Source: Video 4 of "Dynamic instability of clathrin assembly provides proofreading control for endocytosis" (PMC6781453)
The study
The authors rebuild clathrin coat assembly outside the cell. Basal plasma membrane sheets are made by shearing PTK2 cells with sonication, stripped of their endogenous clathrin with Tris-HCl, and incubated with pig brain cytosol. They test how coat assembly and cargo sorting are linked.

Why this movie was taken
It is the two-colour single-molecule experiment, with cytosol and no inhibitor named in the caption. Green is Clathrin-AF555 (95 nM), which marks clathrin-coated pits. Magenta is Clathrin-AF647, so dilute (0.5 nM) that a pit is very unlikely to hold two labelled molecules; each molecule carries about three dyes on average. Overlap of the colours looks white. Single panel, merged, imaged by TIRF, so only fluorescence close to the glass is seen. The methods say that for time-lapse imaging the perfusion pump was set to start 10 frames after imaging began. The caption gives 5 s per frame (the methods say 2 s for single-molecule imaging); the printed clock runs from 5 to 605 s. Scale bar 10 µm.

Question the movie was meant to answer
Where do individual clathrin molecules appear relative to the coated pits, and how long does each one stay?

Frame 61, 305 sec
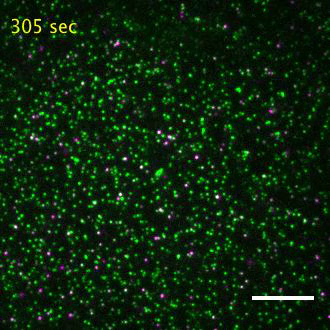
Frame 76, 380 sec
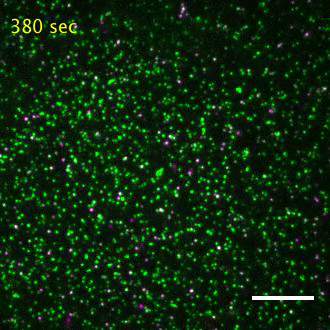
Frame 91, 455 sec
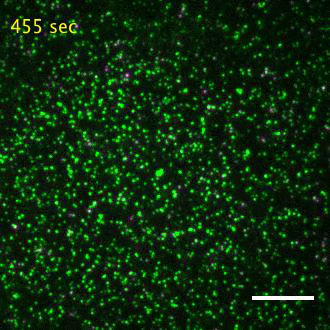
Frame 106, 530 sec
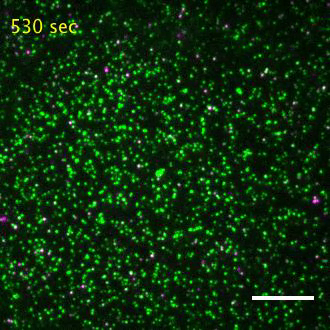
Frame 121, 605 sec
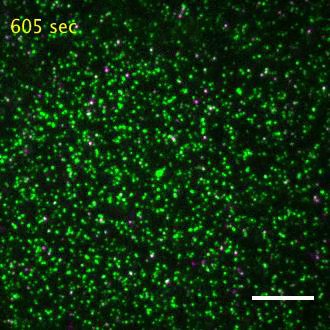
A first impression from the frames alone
Clathrin arrivals outlast net coat growth, pointing to exchange in the cell-free lattice. Measured in the notes: lasting AF647 landings from 310 to 380 s are still about two thirds as frequent as at peak assembly, while net AF555 gain is about a quarter of its peak. Seen: at 575 to 585 s new spots stay on coats that do not grow. Inference: gain and loss of triskelia are nearly balanced. Established: pit clathrin exchanges in living cells, probably needing uncoating factors, so the new element is seeing it molecule by molecule on coats that hardly ever disappear. AF555 bleaching could hide growth and imitate this.

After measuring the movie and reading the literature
Clathrin arrivals slow less than coat brightening
Single clathrin molecules keep landing after the coats' overall brightening slows, but because some coats are still growing and visible label is slowly lost, this mismatch alone does not show that finished coats swap their parts.

First, what could not be tested: washing out the label at plateau, blocking Hsc70 or ATP, and calibrating AF555 bleaching. Without these the movie cannot separate exchange from other losses. Everything below comes from one sheet.

The reader saw that labelled triskelia keep arriving after green brightening has slowed, and read this as exchange near balance. The first half holds. In Video 3, the single-molecule channel of this same recording, landings that stay at least three frames fall from 15.9 per frame at peak assembly to 10.7 at 310-380 s (0.67), while net green gain falls to 0.31 of its peak. But the coats have not stopped: their summed signal rises another 42% after frame 61. Only the last minute or so is near plateau.

The mismatch does not need balanced exchange. Green is fitted by the running sum of lasting landings with one slow loss of 1.8e-3 per second. Labelled molecules that stay put dim at about 2e-3 per second. In Video 1 coat signal declines at about 1.4e-3 per second; the authors assign such decay to pits pulled out of the evanescent field. Against bleaching alone, the AP-fraction curve in Fig. 1I is flat.

Sorting coats by growth before each landing, free of colour leakage, 64 lasting landings split 13, 23 and 28 over low, middle and high growth, and 79 brief ones 25, 28 and 26; off-coat chance gives about 7 each. The lean of lasting landings to growing coats is weak: p=0.017 in one window, 0.063 and 0.058 in two others, and absent as a significant effect for the longest stays. The low-growth third still receives more than the off-coat null, though not more than the stricter one. So arrival on non-growing coats is allowed but not shown to balance loss.

The main idea is the paper's own headline: triskelia exchange one by one in the cell-free coat, about a fifth of events are transient, and this nearly disappears when auxilin cannot recruit Hsc70. Fig. 3F already shows brief and lasting arrivals on coats whose green is full, and Fig. S2 shows stable arrivals as late as 760 s. Exchange in living cells is known from FRAP. What I did not find there is the arrival-against-gain comparison and the sorting by growth.

The lead worth keeping is that brief visits look even across coats whatever their growth (79 events). Whether retention differs needs the authors' raw 2 s data, with and without miniAuxilin3A.

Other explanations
1. Balanced exchange of triskelia on coats that have stopped growing, as the main cause (the reader's view): about 35%. For: 13 of 64 lasting and 25 of 79 brief usable landings are on the low-growth third, both above the off-coat null; the paper shows dissociation that depends on Hsc70/auxilin; the bias of lasting landings to growing coats is only borderline. Against: a loss of the size seen in dimming gives the same bulk curve; departures are not cleanly dissociation: of 370 tracks of at least 8 frames 46%, and of 123 bright ones 20%, vanish from above 75% of starting brightness, although the paper calls bleaching rare.
2. AF555 bleaching alone hides growth: about 10%. For: AF647 dimming matches the fitted loss. Against: flat AP-fraction plateau with only ~3% dynamic events; AF647 is a different dye with longer exposure (500 against 100 ms).
3. Blinking counted as new landings: a contributor to the sheet-wide rate, not the main cause. 85 of 511 late lasting landings (17%) follow a track at the same site within 10 frames, against 4.75% on random coats. The per-coat counts already exclude this: removing re-detections drops 1 of 64 lasting and 0 of 79 brief events.
4. Splice, drift or saturation: excluded.

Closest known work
Nearest: PMC6781453 (opened; the source). Same movie and same conclusion, that single triskelia exchange in the cell-free coat, with Hsc70/auxilin perturbation; it confines the claim to growing pits. Left over: only the landing-rate against net-gain comparison and the per-coat sorting, on one sheet.
PMC6279376 (opened, passages): FRAP of single clathrin structures in cells, recovery t1/2 3.8-16 s, and cites earlier FRAP showing extensive exchange; living cells, bulk recovery, no single molecules.
PMC12146748 (opened, passages): early GAK-Hsc70 at pits, proposed to drive clathrin exchange; cites ATP-dependent exchange at individual pits and at large flat lattices (Wu 2003, Grove 2014, Loerke 2009).
PMC6977972 (abstract only): single-molecule turnover in fission yeast endocytosis; different organism. PMC149989 (Wu 2003) could not be opened.

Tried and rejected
Green change across the landing itself (+23% on landing coats against +3% on all coats) was rejected because AF647 leaks into the video's green channel; only green from before the landing was used. On-coat fraction at landing (81%) was rejected for the same reason. Video 3/4 misregistration was tested and excluded. Shifting all landings as the null was too strict because it carries on-coat landings along: with it the low-growth count of 13 is inside chance (mean 9.6, limit 15.5); with the off-coat-only null it is just above. An earlier smaller random-shift null gave 16/17/10 of 43 usable in the low/middle/high thirds. My first draft put more weight on the growth bias; the re-test with other windows weakened it. Video 3 as an independent repeat was rejected (same recording).

